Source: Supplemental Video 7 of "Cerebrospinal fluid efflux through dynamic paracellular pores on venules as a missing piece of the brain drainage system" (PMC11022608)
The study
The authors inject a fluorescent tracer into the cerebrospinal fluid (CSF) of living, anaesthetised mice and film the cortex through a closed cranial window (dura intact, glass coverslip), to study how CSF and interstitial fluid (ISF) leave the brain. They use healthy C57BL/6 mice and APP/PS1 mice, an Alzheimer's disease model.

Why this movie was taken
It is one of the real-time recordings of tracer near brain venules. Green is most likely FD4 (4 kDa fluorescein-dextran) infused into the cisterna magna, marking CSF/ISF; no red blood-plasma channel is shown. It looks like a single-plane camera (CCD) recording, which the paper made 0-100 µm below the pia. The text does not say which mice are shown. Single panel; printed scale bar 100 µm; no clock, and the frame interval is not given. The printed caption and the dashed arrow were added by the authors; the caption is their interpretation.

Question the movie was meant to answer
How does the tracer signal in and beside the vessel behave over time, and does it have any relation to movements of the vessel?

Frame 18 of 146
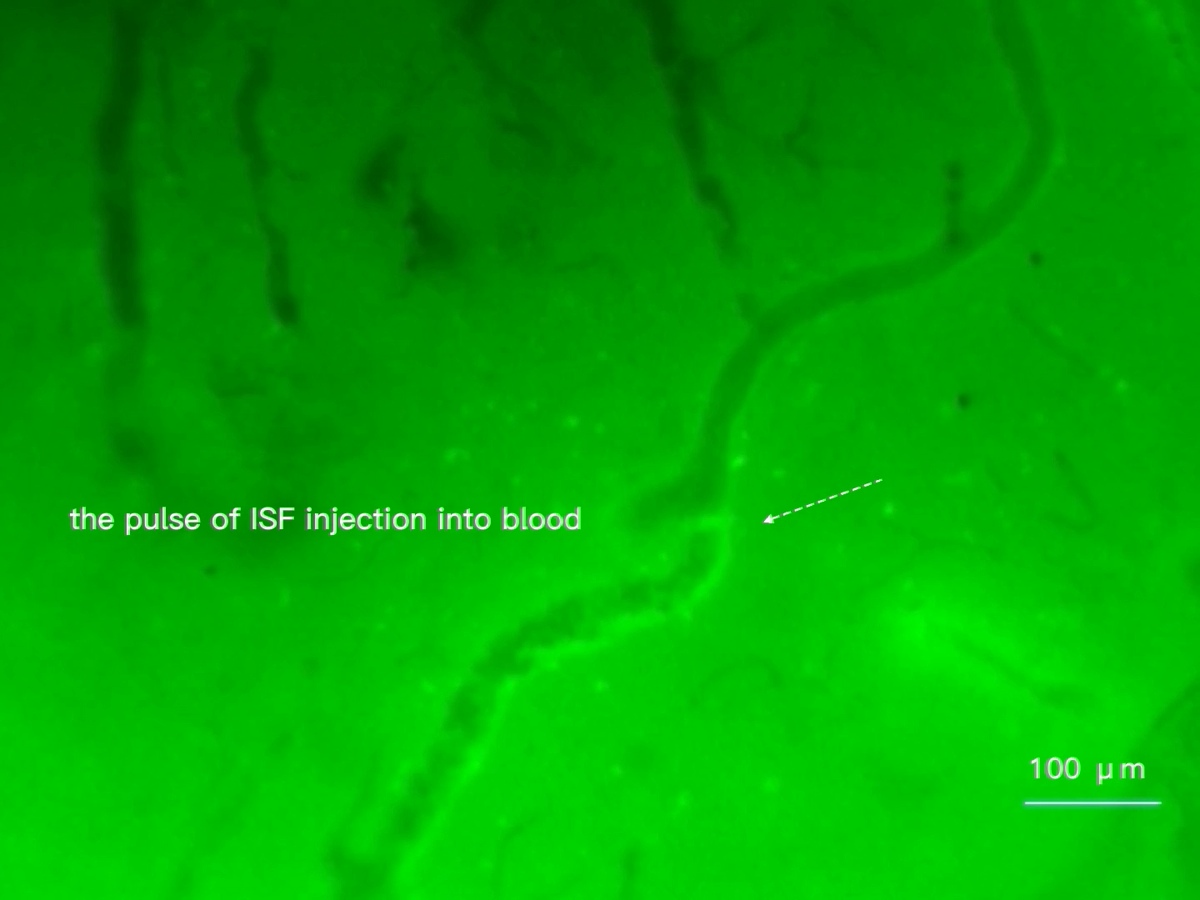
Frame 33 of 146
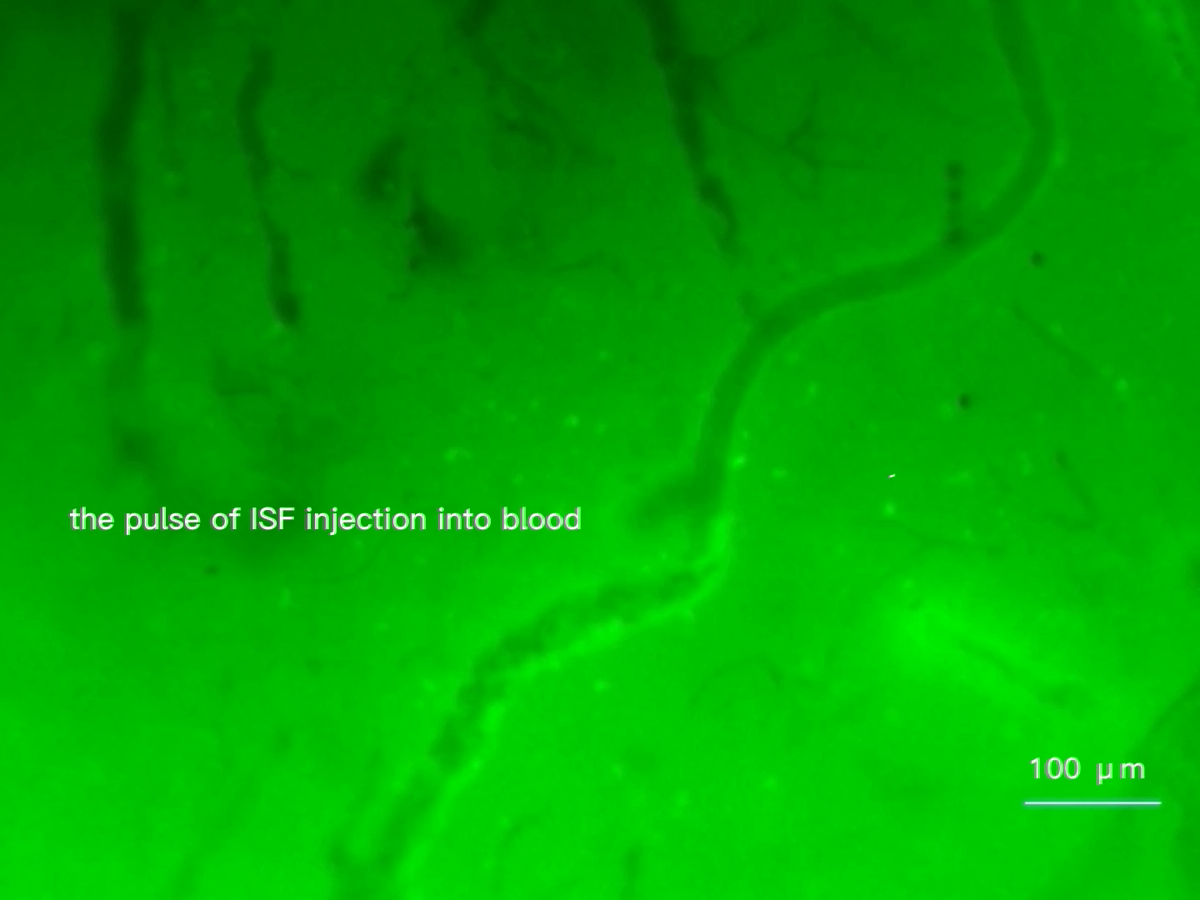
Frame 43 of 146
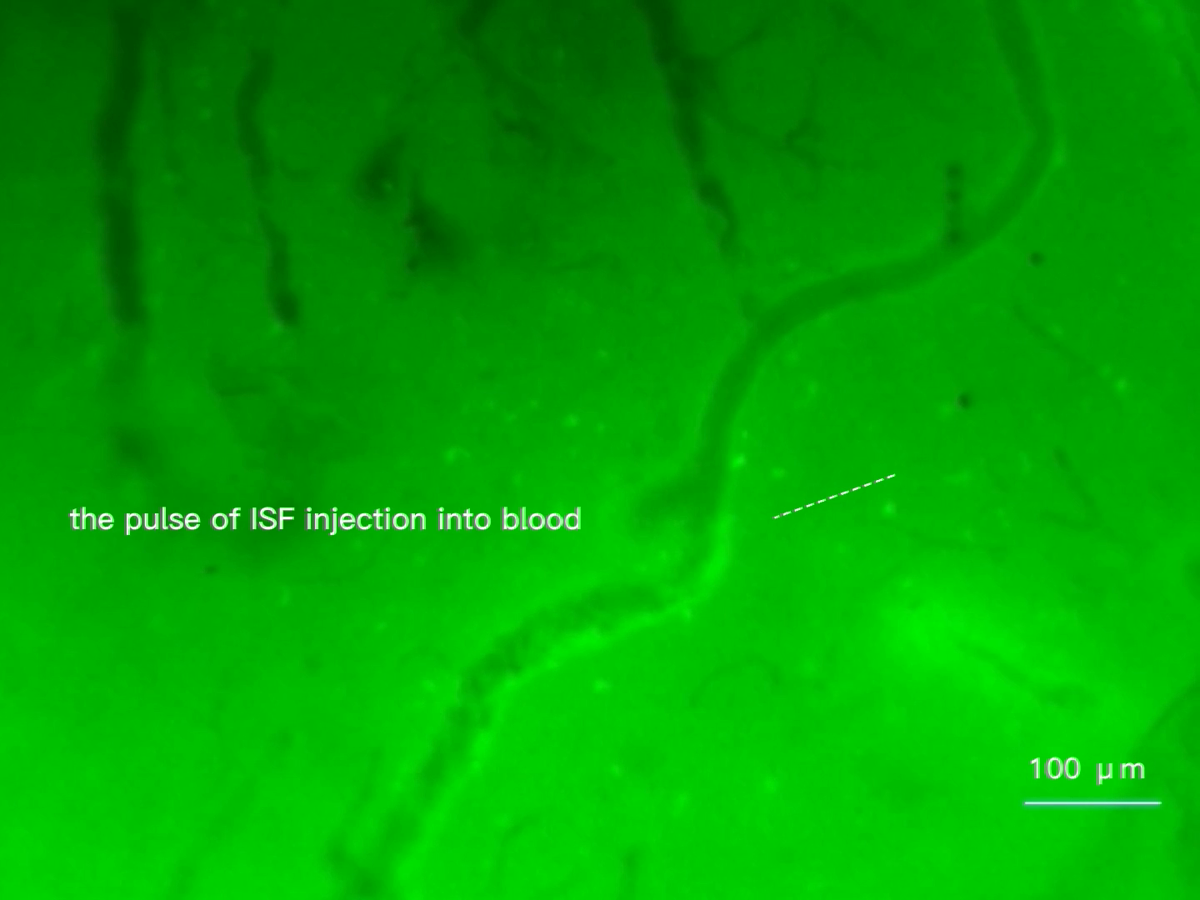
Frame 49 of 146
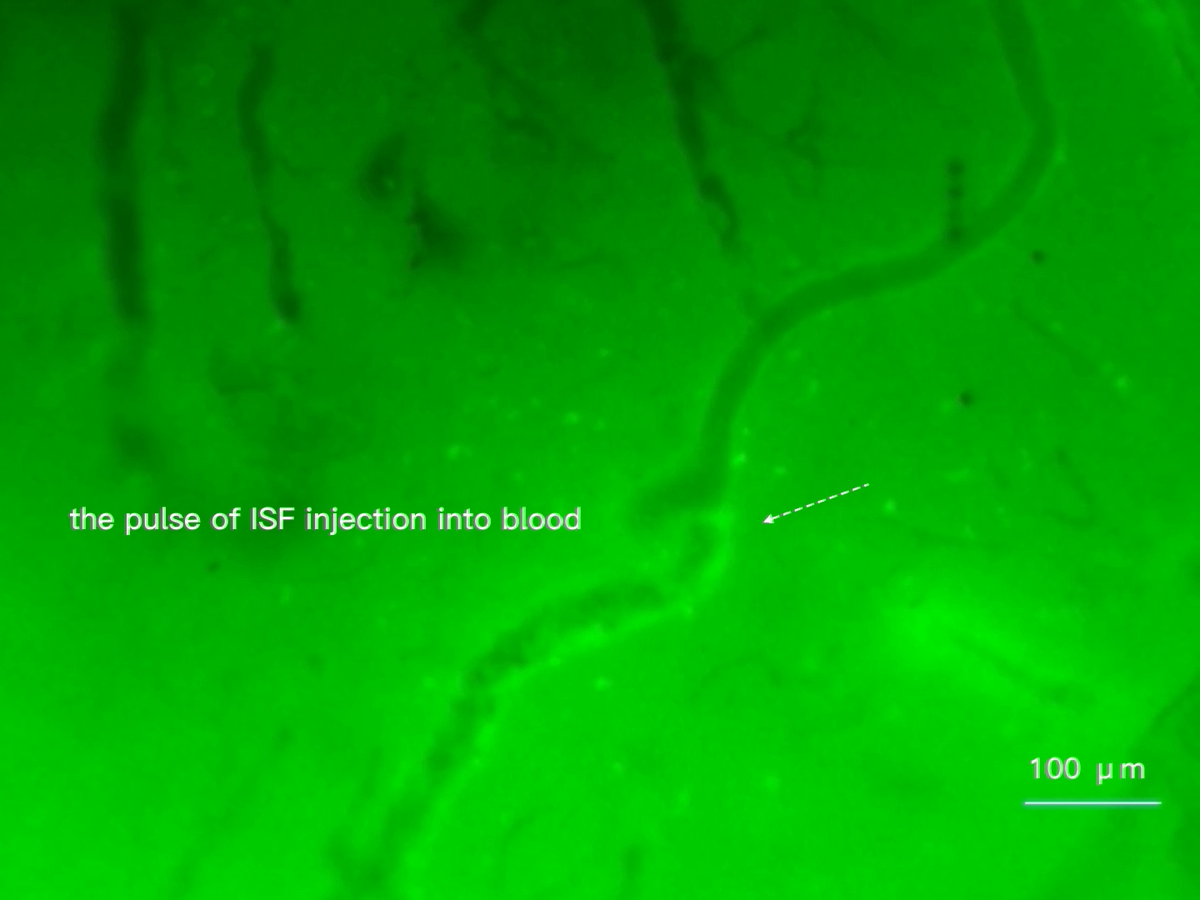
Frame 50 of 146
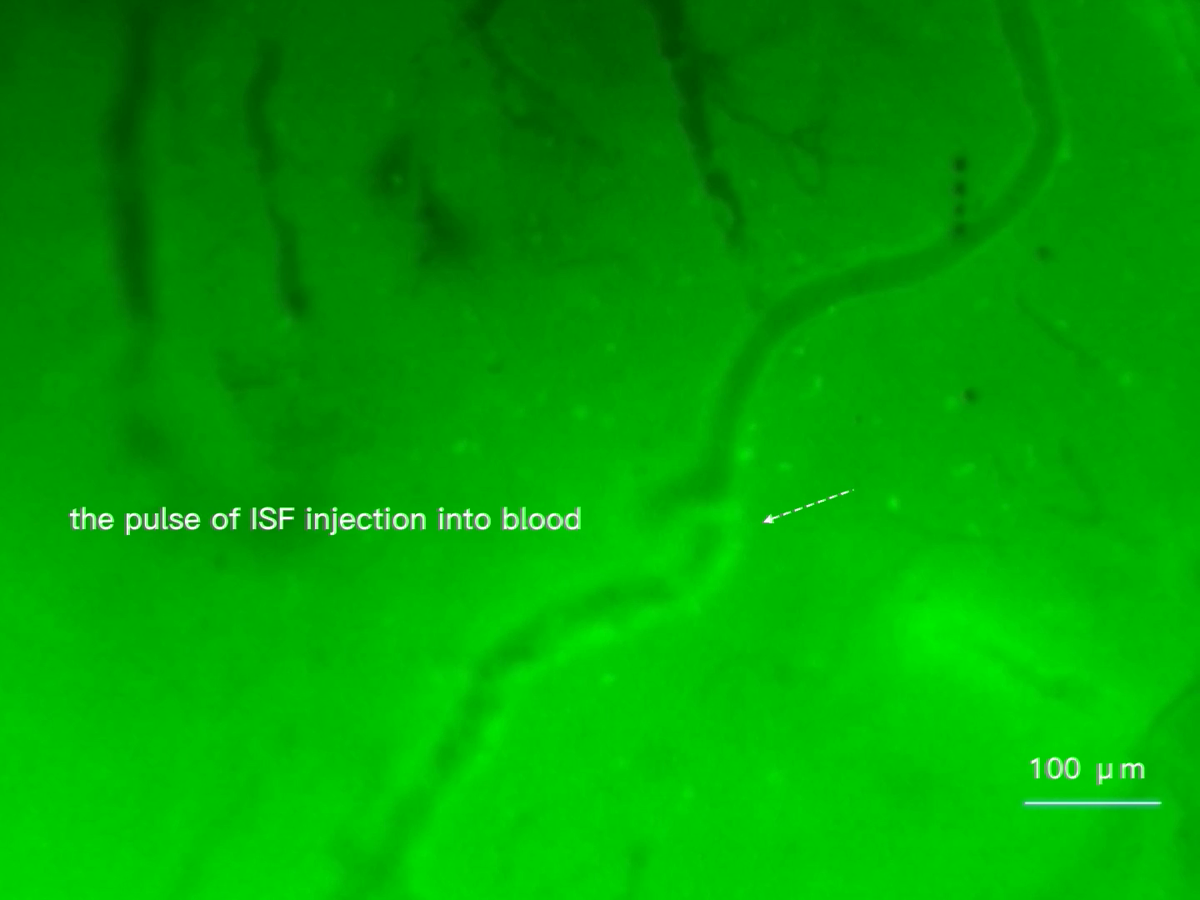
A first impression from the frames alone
The pale volume replaced in each round looks too large for slow leakage across the wall. Seen: the lower column withdraws by about 15-30 µm per round in a lumen nearly 30 µm wide, and bright fluid fills the gap while only a thin dim strip of blood follows along the inner side. Inference: if the gap fills the lumen depth, each round brings in roughly 10-20 picolitres of cell-poor fluid. Established: brain endothelium normally restricts a 4 kDa dextran. So much fluid at one spot in each pulse fits an open channel or a joining vessel better than passage through intact endothelium. This limits both the captioned idea and its alternatives, and the notes did not use it.

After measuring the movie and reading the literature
Bright fluid plugs form when vein flow stalls
In one small brain vein, all five bright plugs that cut the blood column formed when flow further down slowed sharply or backed up; if they fill the vessel they are far too large for seepage through intact wall, but the movie cannot tell an open wall hole from an ordinary joining vessel.

First, what this movie cannot show: depth of the bright fluid, its identity, and the flow balance at the junction. Tracking in the upper vessel failed. Picolitre values assume a round, filled lumen, and all timing comes from five rounds in one vessel.

The reader proposed that each round brings too much pale fluid for slow leakage, favouring an open channel or a joining vessel. The pale gap is real: in 5 of 5 rounds a bright band crosses the lumen below the junction and cuts the blood strip at its root. It is 14-20 um long at birth and 8-18% brighter than tissue; in 4 of 4 complete rounds it covers 90-100% of the lumen width. That is about 8-11 pL for the gap, or 16-18 pL per round with the standing rim, matching the reader's estimate.

The described withdrawal is wrong. The column advances about 58 um per round near the junction and, at each birth, slows below half speed in 5 of 5 rounds. It reverses far downstream in 4 of 5, but nearest the junction in only 2 of 5. Spacing-matched surrogates reach this timing with P=0.0009. Rounds 1, 3 and 5 have almost no tissue motion; rounds 2 and 4 do. Diameter shows no clear pulse.

Volume rules out intact endothelium by orders of magnitude, using a recalled conductivity. It does not count against the authors' pore: their dimensions pass 10-18 pL in 0.3-1 s at 0.3-1.6 mmHg (duration assumed). So the first half of the inference holds conditionally and the second half is weak.

I favour two streams sharing one lumen, the cell-poor one from a hidden vessel or from plasma separated at slow flow (about 55%, inferred). Against it: no feeder is visible, the rim barely dims as the band forms, and near and far displacements disagree during births, so storage or an unseen branch is required.

Elsewhere, a pulsing bright plug occurs in 1 of 5 opened movies, Video 3, but a stall could not be tested there. Video 5 has bright gaps that are absent in Video 6 of the same field.

The paper says the pulse 'seemed to couple with the vascular pulsation'. Figures 1-4 do not show this venule or plot it. What remains new is small: timing to flow slowing or reversal, and a conditional volume. A plasma dye with depth imaging would decide the source.

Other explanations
1) Pulsed CSF/ISF entry through an open wall pore (authors), about 27%. For: tracer-bright, starts at the outer wall, rim not depleted. Volume does not exclude it: the paper's trumpet pore (5.9 to 1.7 um over 5.5 um) would pass 10-18 pL at about 0.3-1.6 mmHg if a round lasts 0.3-1 s (duration assumed, no clock). Against: no pore or jet seen, no second channel.
2) Seepage through intact endothelium, below 1% if the fluid is luminal: with a recalled, not looked-up, conductivity (2e-9 cm/s/cmH2O) 100 um of wall gives about 0.002 pL/s.
3) Bright sheet over, or beside, a continuous blood column, about 15%: full width is crossed in 4 of 4 complete rounds and plugs travel with the column, but depth is unseen.
4) Focus or motion artefact, about 2%: rounds 1, 3, 5 have almost no motion.
5) Torn or damaged vessel under the window: cannot be tested, overlaps with 1.

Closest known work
PMC11022608 (opened, nearest): reports the pulse and calls it coupled to vascular pulsation. Left as new: the plug forms as downstream flow slows or reverses (5 of 5 rounds, one vessel), without a clear diameter pulse, and a conditional volume. PMC11291892 (passages read): 70 kDa tracer from the cisterna magna in mouse two-photon imaging labels perivenous spaces less often than periarterial ones and concludes veins have a limited role in exchange; the passages I read describe no luminal plugs. PMC6082273 (passages read): on-off flow in microfluidic channels makes red cells aggregate, with red-cell-depleted plasma from sedimentation; supports cell-plasma separation at stopped flow as a possibility, but in vitro and over seconds. PMC7979157 and PMC4735796: abstracts only. Four searches.

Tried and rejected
Looped or spliced movie: only consecutive duplicates. Focus or motion origin: rejected from rounds 1, 3, 5. Diameter pulse: none clear. Upper-vessel flow: tracking failed (r 0.09-0.50), while the lower vessel gave median r 0.87-0.93, so the junction balance is missing. Tissue tracking control gave scattered shifts, as expected. Left stump brightness: weak, r=0.33. Simple sweep of the stored rim: not supported, rim barely dims. Flow stall in Video 3: tracking failed. The 40 circular shifts of a check are not independent because the signal is periodic; the spacing-matched surrogate of a check replaces them, still with only 5 rounds.

